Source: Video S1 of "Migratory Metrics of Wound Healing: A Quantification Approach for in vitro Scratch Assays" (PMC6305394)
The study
The authors combine the scratch assay with live imaging. They scrape a straight line through a confluent monolayer of cultured cells with a pipette tip, film it, and track cells to measure displacement, velocity and number of nearest neighbours. They compare cell lines and media conditions.

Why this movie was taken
It is the serum-free condition for A4, a human high-grade serous ovarian adenocarcinoma line; matching movies show A4 with serum or TGFβ, and two other lines. The label "A4_SS" means A4 without serum. Cells spent 24 h in serum-free medium before scratching; mitomycin C (10 µg/mL) was then added to block proliferation. Single grey-scale panel, 10X objective on a Leica SP5; no fluorescent marker is mentioned for this movie. The scratch runs horizontally across the field. The protocol gives one image every 30 min; the printed clock (top right) runs from 0 to about 16 h. Scale bar 500 µm (bottom right).

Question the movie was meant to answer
How do A4 cells behave after a scratch in the absence of serum, and do they move individually, collectively or both?

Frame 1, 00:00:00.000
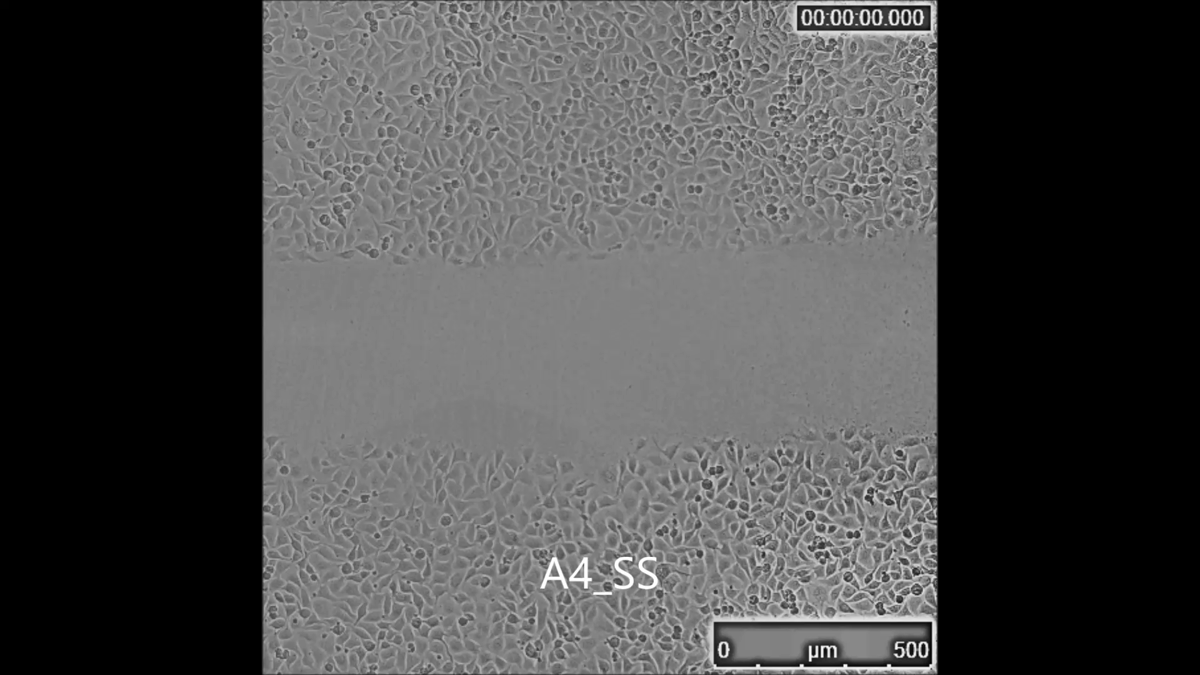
The system is a confluent sheet of A4 ovarian carcinoma cells that has just lost a strip of its members. Cells in such a sheet are held by neighbours and by adhesions to the substrate. In other scratched monolayers, a new free edge releases contact inhibition, and border cells polarise through Rac- and Arp2/3-driven lamellipodia, then either pull followers along through cadherin junctions or break away singly. Serum normally feeds this with growth factors and lysophosphatidic acid. Here the cells have been starved for 24 h and mitomycin C is meant to block proliferation, so closure should come mainly from migration and spreading, powered by autocrine signals and the free space itself.

At time zero the wound is fresh: the gap is about 400 µm wide and essentially cell-free, and both margins are fairly straight, with few obvious protrusions reaching into it. Behind them the cells are tightly packed, polygonal to spindle-shaped, with no common orientation toward the gap, so the sheet does not yet look polarised. Many rounded cells sit on or among the spread ones. Some are touching pairs of similar size, which would fit cells in or just past mitosis; others may be loosely attached, dying or scratch-dislodged, and a still view cannot sort them. Whether the edges advance as sheets or shed individuals remains open.

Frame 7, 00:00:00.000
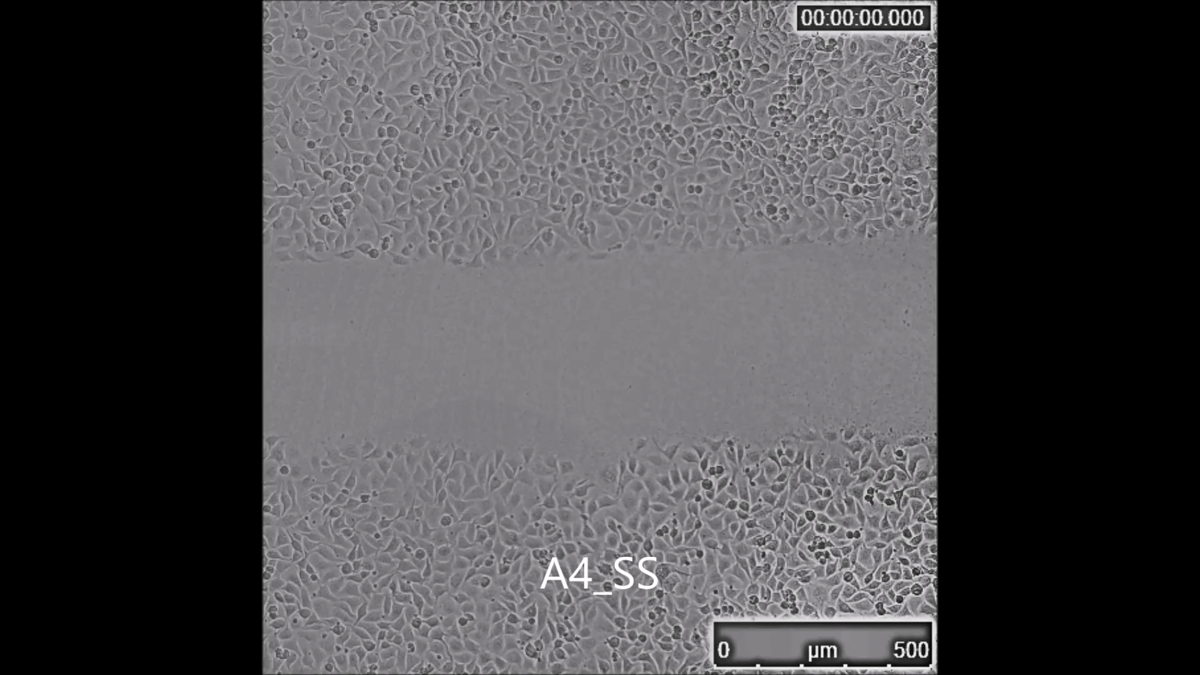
The sheet has not moved, because the clock still reads zero: this is the starting state held on screen, with the same border cells, rounded clusters and cell-free gap in the same places. It therefore says nothing about how quickly starved A4 cells respond, and the stillness should not be read as a lag or as immobility.

The held view does sharpen the baseline. A few cells on the lower margin already have short, tapered processes pointing into the gap, beside fine fragments on the newly bared substrate. These processes could be early protrusions, but this soon after scraping they may equally be pre-existing spindle shapes or tethers left where neighbours were torn away. Only later extension and forward movement of the cell bodies would show that these cells have polarised toward the free space.

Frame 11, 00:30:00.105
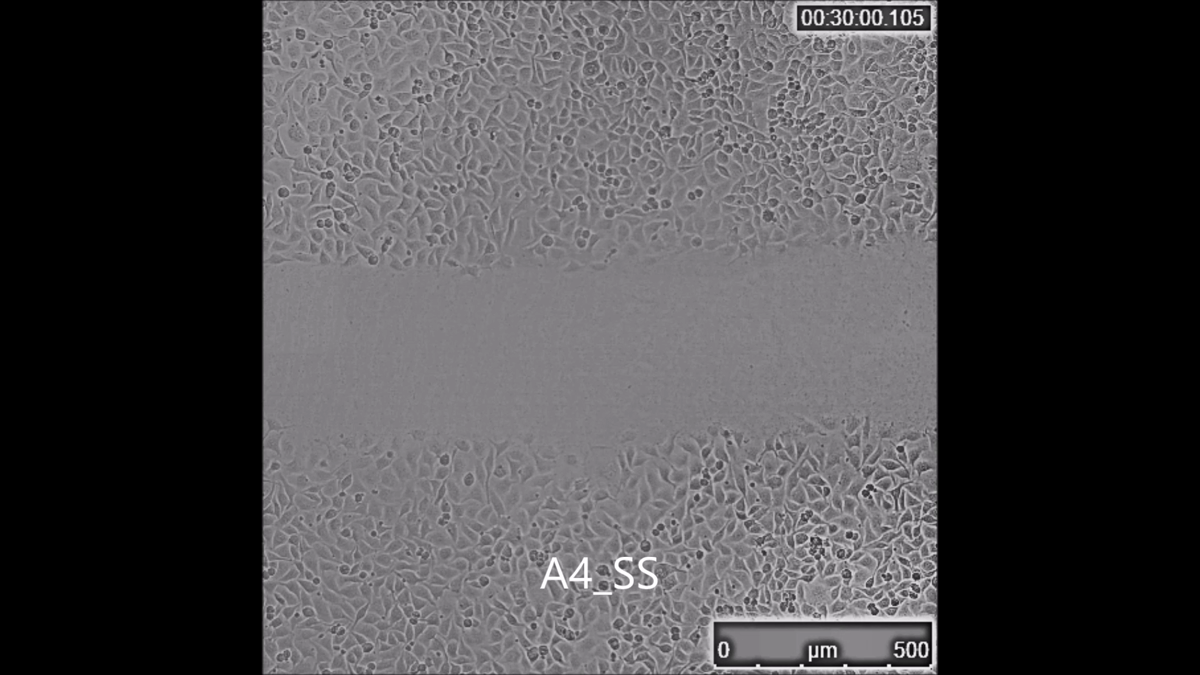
The starved sheet has begun to respond within half an hour: border cells on both margins now reach roughly 10-20 µm further into the gap, while specks on the bare substrate stay put, so the advance is not stage drift. The lead is uneven. Pointed cells on the lower margin extend furthest, which favours early protrusion over torn tethers for at least some of the processes noted earlier, and one upper-border cell has put out several short points. Most of this early gain is probably spreading, with actin-driven protrusions gripping the freed substrate, since loss of neighbours alone can trigger this without serum.

Cells well behind the edge have also changed shape and position, so motility is not confined to the border. Some of the rounded cells are dividing: in the lower sheet at least three single round cells become touching pairs within this half hour, so neither starvation nor mitomycin C has stopped cells that were already close to mitosis. Other rounded cells only shift or regroup, as expected if they are loosely attached. Front cells remain in contact with the sheet and none has clearly broken away, but one interval cannot separate coordinated migration from individual jostling.

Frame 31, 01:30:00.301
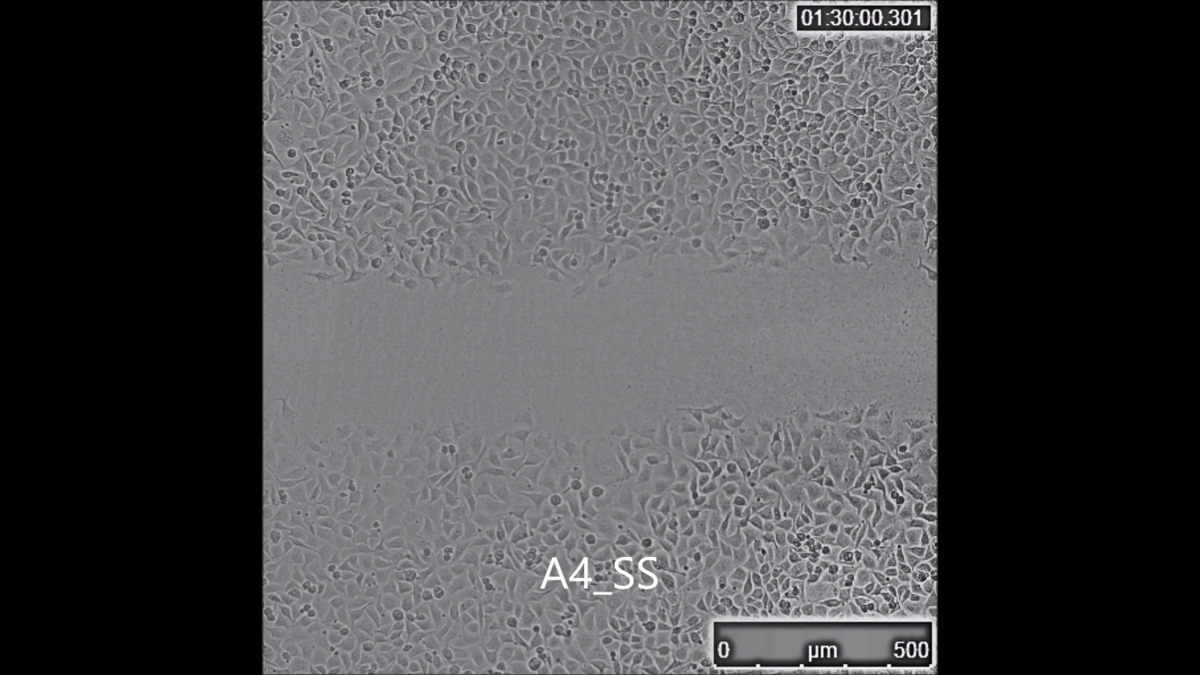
The starved sheet has moved from first spreading into real migration: over this hour both margins advance roughly 20-40 µm, with cell bodies as well as processes moving forward, while specks on the bare substrate stay put. Without serum, autocrine signals and the free edge are evidently enough to sustain movement, probably through Rac-driven protrusion and integrin grip.

The front advances as a loosened group. Border cells flatten and spread apart, and several on the upper margin sit slightly ahead with thin gaps behind them, though lasting detachment is not established. Along the lower margin, a broad, thin cell with a granular centre spreads into an earlier recess, and its centre follows by nearly 20 µm. Some leaders lie parallel to the edge rather than pointing into the gap. Deep in the lower sheet, another broad flat cell hardly moves although its neighbours rearrange, which fits net advance being so far concentrated near the front.

Division runs alongside: several round cells in the lower sheet, some crossed by a dark band that fits a metaphase plate, become pairs by 01:30. Proximity and shared direction favour weakly coupled collective movement, with considerable individual freedom.

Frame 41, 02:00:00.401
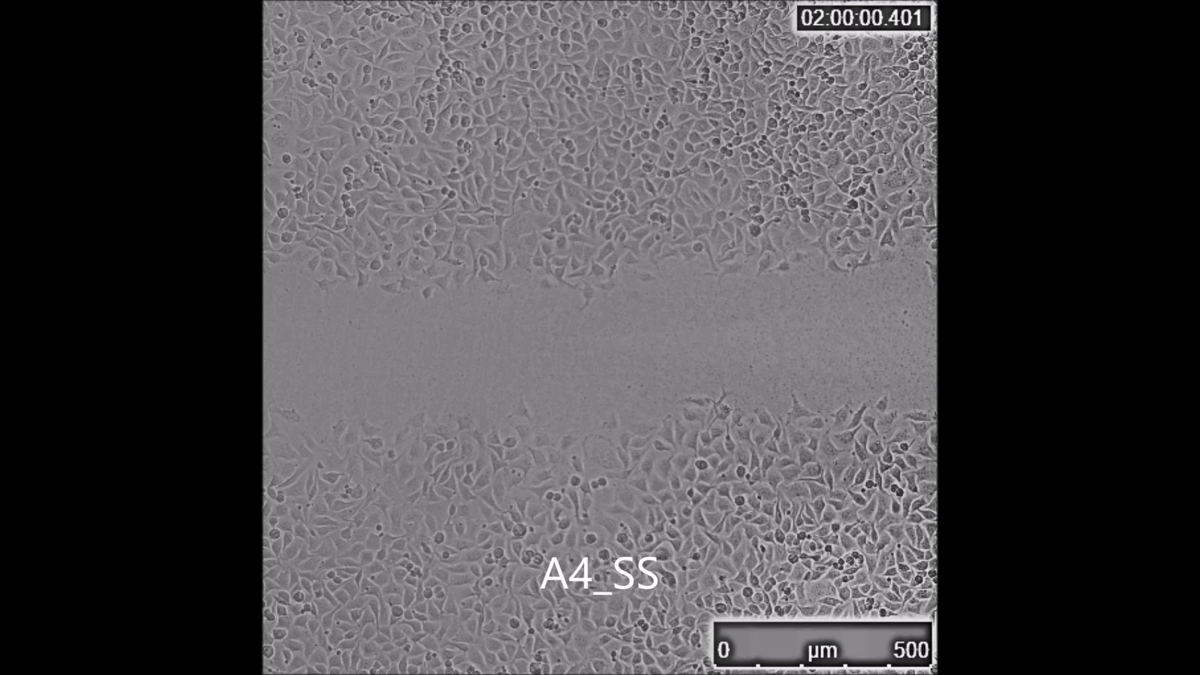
The starved sheet keeps closing the wound at a steady pace. Over this half hour border cells gain mostly about 10-20 µm, and the foremost tips somewhat more, so the earlier advance was not just a brief spreading burst. Several lower-margin cells now taper toward the gap, suggesting that more front cells have polarised toward it. Polarity is still reversible: one lower-margin cell that had a pointed process now lies flatter and nearer the sheet, as if that protrusion failed to hold its grip.

On the upper margin the first rows are loosening. Gaps open between leaders, and a few cells behind them are drawn out into long, thin processes. These could be trailing tails slow to release their adhesions or stretched contacts between neighbours; phase-type contrast cannot show the junctions. The broad cell filling the lower-margin recess creeps forward by about 10 µm, a little behind its neighbours, so that part of the edge still lags. Most leaders stay close to followers, so this remains loosely collective movement, with individuals changing course independently.

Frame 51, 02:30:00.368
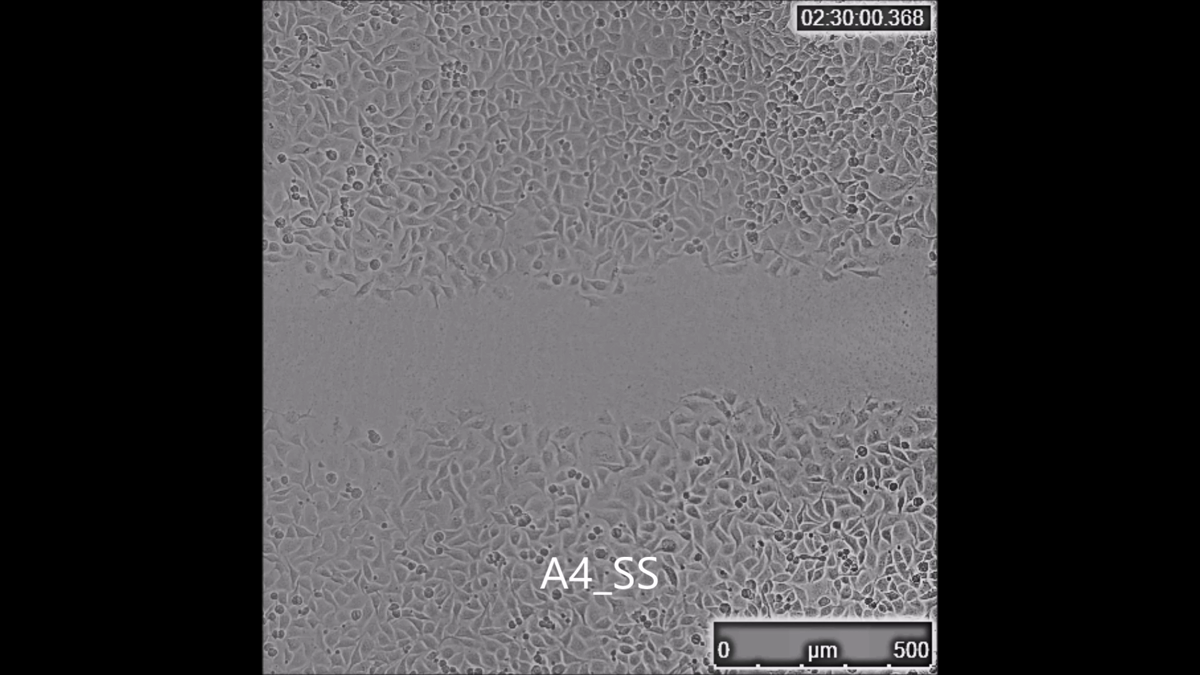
The starved sheet keeps migrating, but unevenly: the upper margin gains roughly 10-25 µm in this half hour, while much of the lower margin changes shape more than it advances. On the upper left, fixed specks on the bare substrate confirm the movement. Border cells there form a loose row at similar depth, several drawn out, and one previously compact leader now sends a tapered process about 20 µm into the gap with little movement of its body. This fits a cycle in which actin-driven protrusion comes first and contraction pulls the body along later.

Leaders still turn independently: the foremost upper cell near mid-gap now lies along the edge, and the branched lower-margin leader has lost its sharp tip. Behind the upper edge, the cell with long, thin processes stays nearly in place as they shorten, which suggests retraction rather than stable tethering. The broad lower cell moves forward by about 10 µm, keeping up with the slower stretches of its margin. One upper-left leader is joined to neighbours by only a thin strand, but no lasting escape is evident, so movement remains loosely collective.

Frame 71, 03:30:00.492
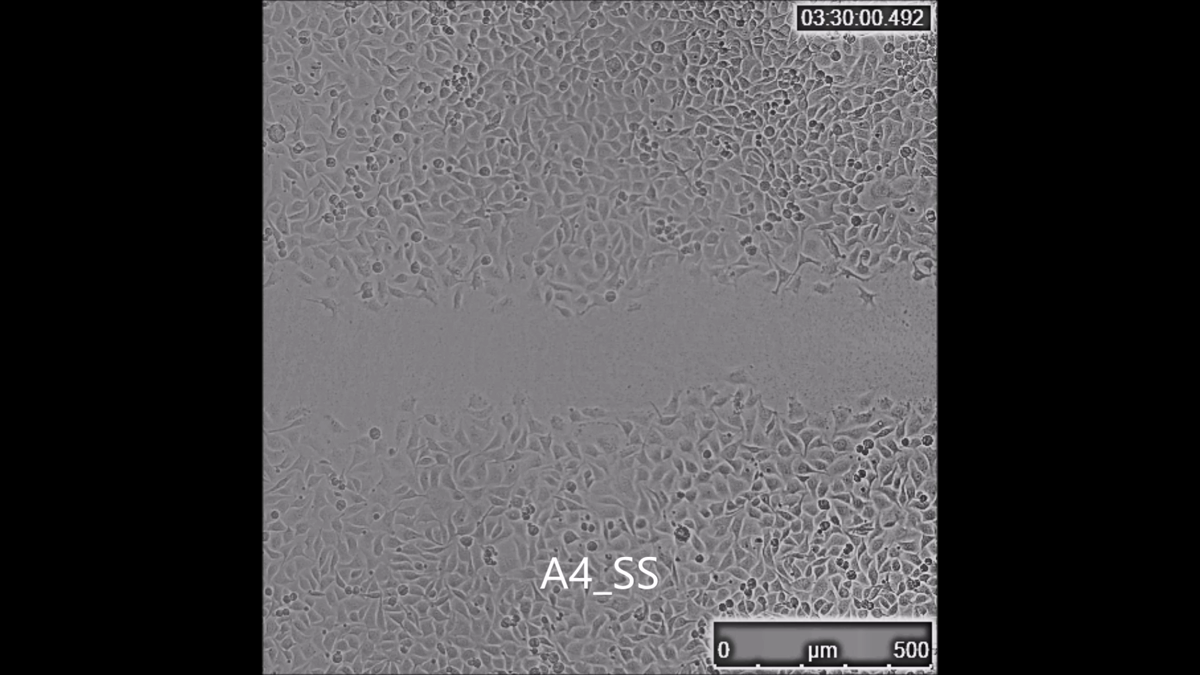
The starved sheet is still closing the wound, and some leaders now begin to part from it. Border cells mostly gain about 20-30 µm over the hour, but the front cell of the upper right moves about 50 µm. It still lies against its neighbours at 02:30, is alone on bare substrate by 03:00 and changes from a spindle to a star with several processes by 03:30, as if it is sampling directions without one dominant lamellipodium. On the lower margin, a broad leader steps a similar distance ahead in both half hours, leaving a narrow gap behind it. Both cells probably escape because adhesion to neighbours is weak relative to traction; rejoining remains possible. Elsewhere the front stays grouped, and the broad lower cell moves about 20 µm with its margin.

Mitosis reaches the front itself: an upper-right border cell is round at 02:30, a pair at 03:00 and no longer a round pair at 03:30. Far back in the upper sheet, a giant flat cell with a granular centre rounds into a sphere about 45 µm wide with a branched dark figure inside, probably a large, multipolar chromosome array. Deep in the lower sheet, another large cell rounds up with a lobed outline, which suggests blebbing death, though arrested mitosis is possible. Movement now looks mixed: mainly loosely collective, with a few individuals.

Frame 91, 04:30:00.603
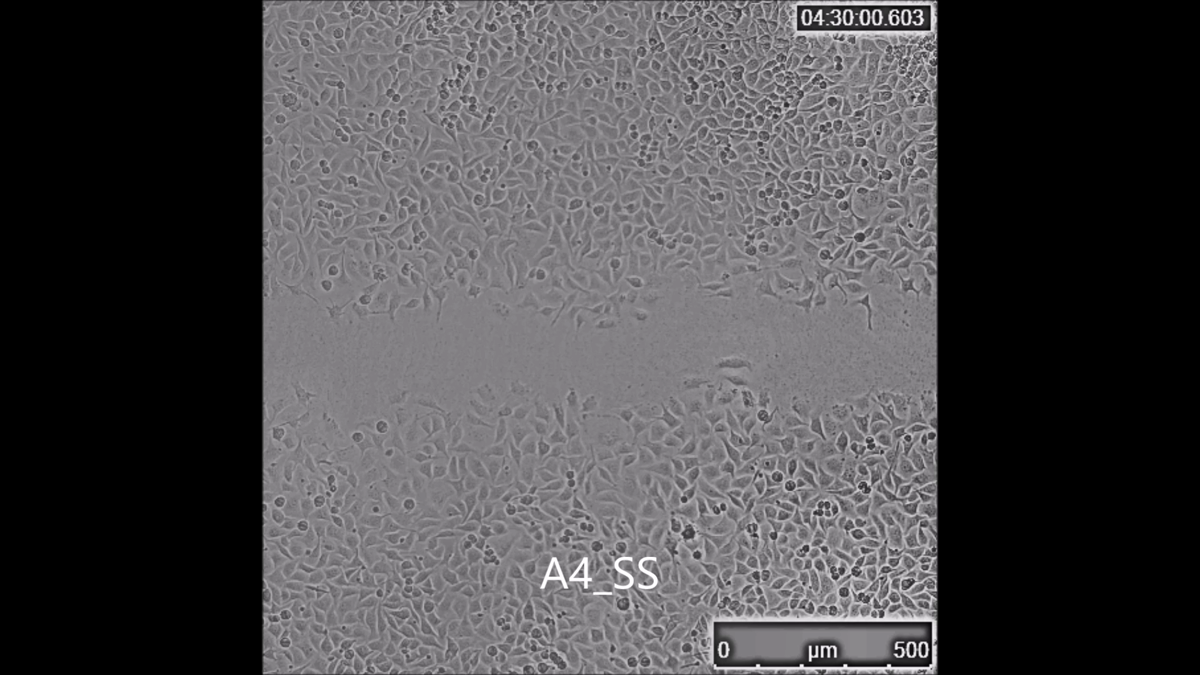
The starved front keeps closing, with the upper margin gaining mostly about 30-40 µm while the lower right edge barely advances, so migratory drive varies along the sheet. The gap is now about half its starting width. The star-shaped scout at the upper right now favours one direction: its short processes have resolved into one long process reaching about 40-50 µm into the gap while its body hardly moves. Probably Rac activity became concentrated at one pole, with body contraction lagging. Neighbours have closed up behind it, so it is less isolated.

The lower-margin leader moves about 25-30 µm further, mostly in the second half hour, and two nearby cells now accompany it ahead of the edge. This favours small-group escape over a purely solitary one. All three lie parallel to the margin yet have moved perpendicular to it, probably on a broad lamellipodium, so lying along the edge does not show poor polarity.

Deeper in, the lobed cell stays knobbly and becomes more compact, which strengthens the case for death over mitosis.

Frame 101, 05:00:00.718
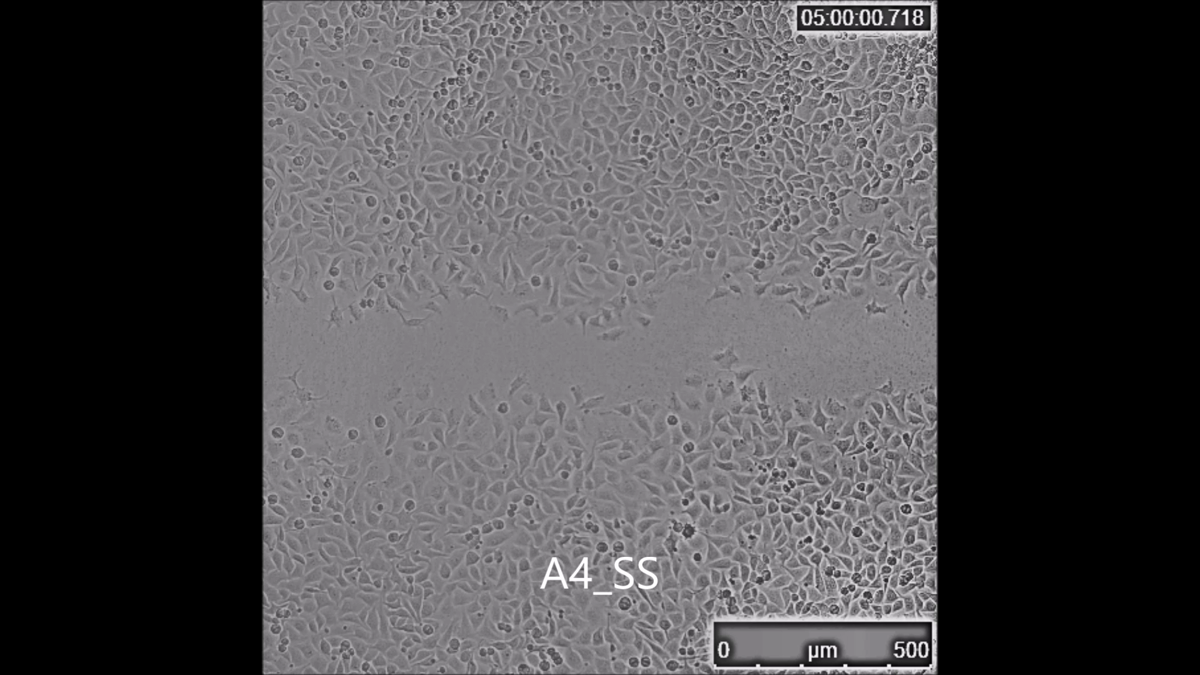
The starved sheet keeps closing the wound, but leaders prove changeable in how they hold polarity. The upper-right scout no longer has its long process: it is a compact star again, its body only about 15-20 µm further in, short of where the tip had reached. Probably that protrusion partly pulled the body forward before its adhesions gave way. On the lower-left margin a star-shaped cell does the opposite, extending a forked process about 35-40 µm while its body stays put.

The lower-margin leader changes from broad to angular, moving forward about 15-20 µm and also sideways; its companions trail at different rates, so the group is loosely coordinated. The lower-right edge, slow before, now has a pointed cell about 20 µm further out, and the mid-gap upper group advances about 15-25 µm together. Movement therefore remains mixed. The lobed, probably dying cell is still anchored and knobbly.

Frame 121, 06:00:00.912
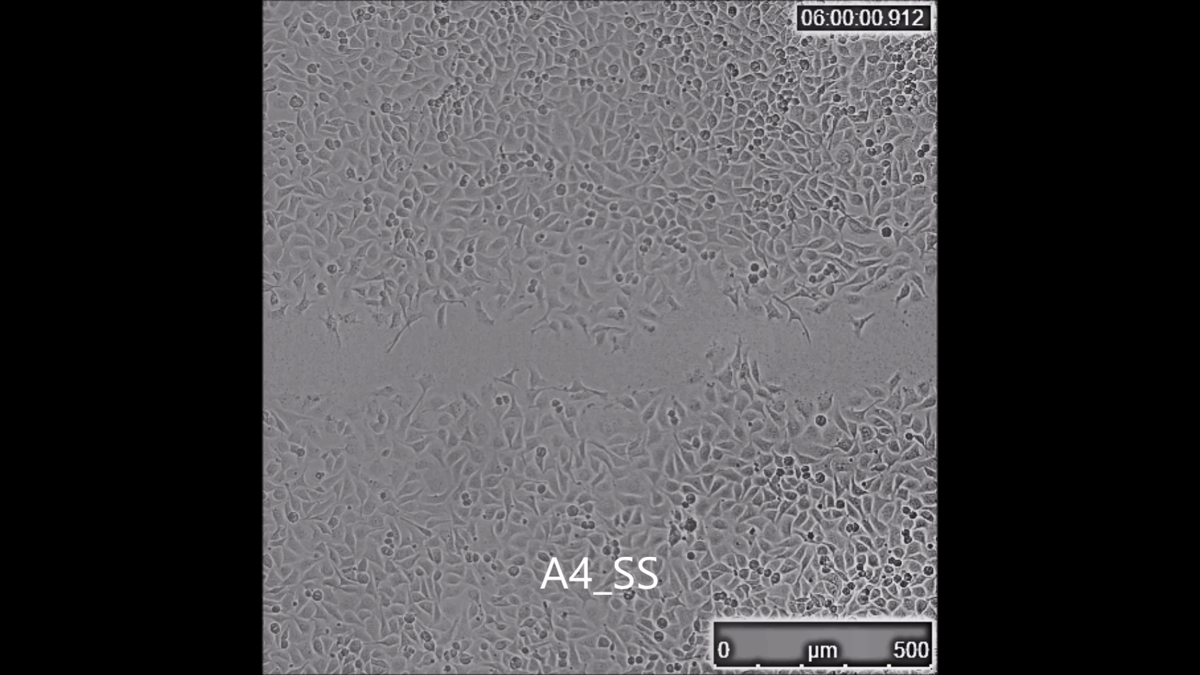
The starved sheet keeps closing the wound, with the gap now at roughly a third of its starting width, and leadership at the front changes hands. The lower-margin leader stays almost in place and flattens, while its companions elongate side by side and push their tips about 20 µm past it. This wedge favours small-group movement with replaceable leaders. The upper-right scout, still alone, stretches and then becomes three-pronged about 50-60 µm further on, partly sideways. Two other upper leaders extend slender processes about 60 µm into the gap, whereas the lower-left forked process was withdrawn within half an hour without pulling its body forward.

Division is frequent right behind the front: three single round cells near the lower-left edge, one with a metaphase-like band, become touching pairs by 05:30 and mostly flatten by 06:00, and one new cell has rounded up on the lower right. Mitomycin C acts mainly by crosslinking DNA and hindering its replication, so cells already past S phase can probably still divide; closure may not be purely migratory.

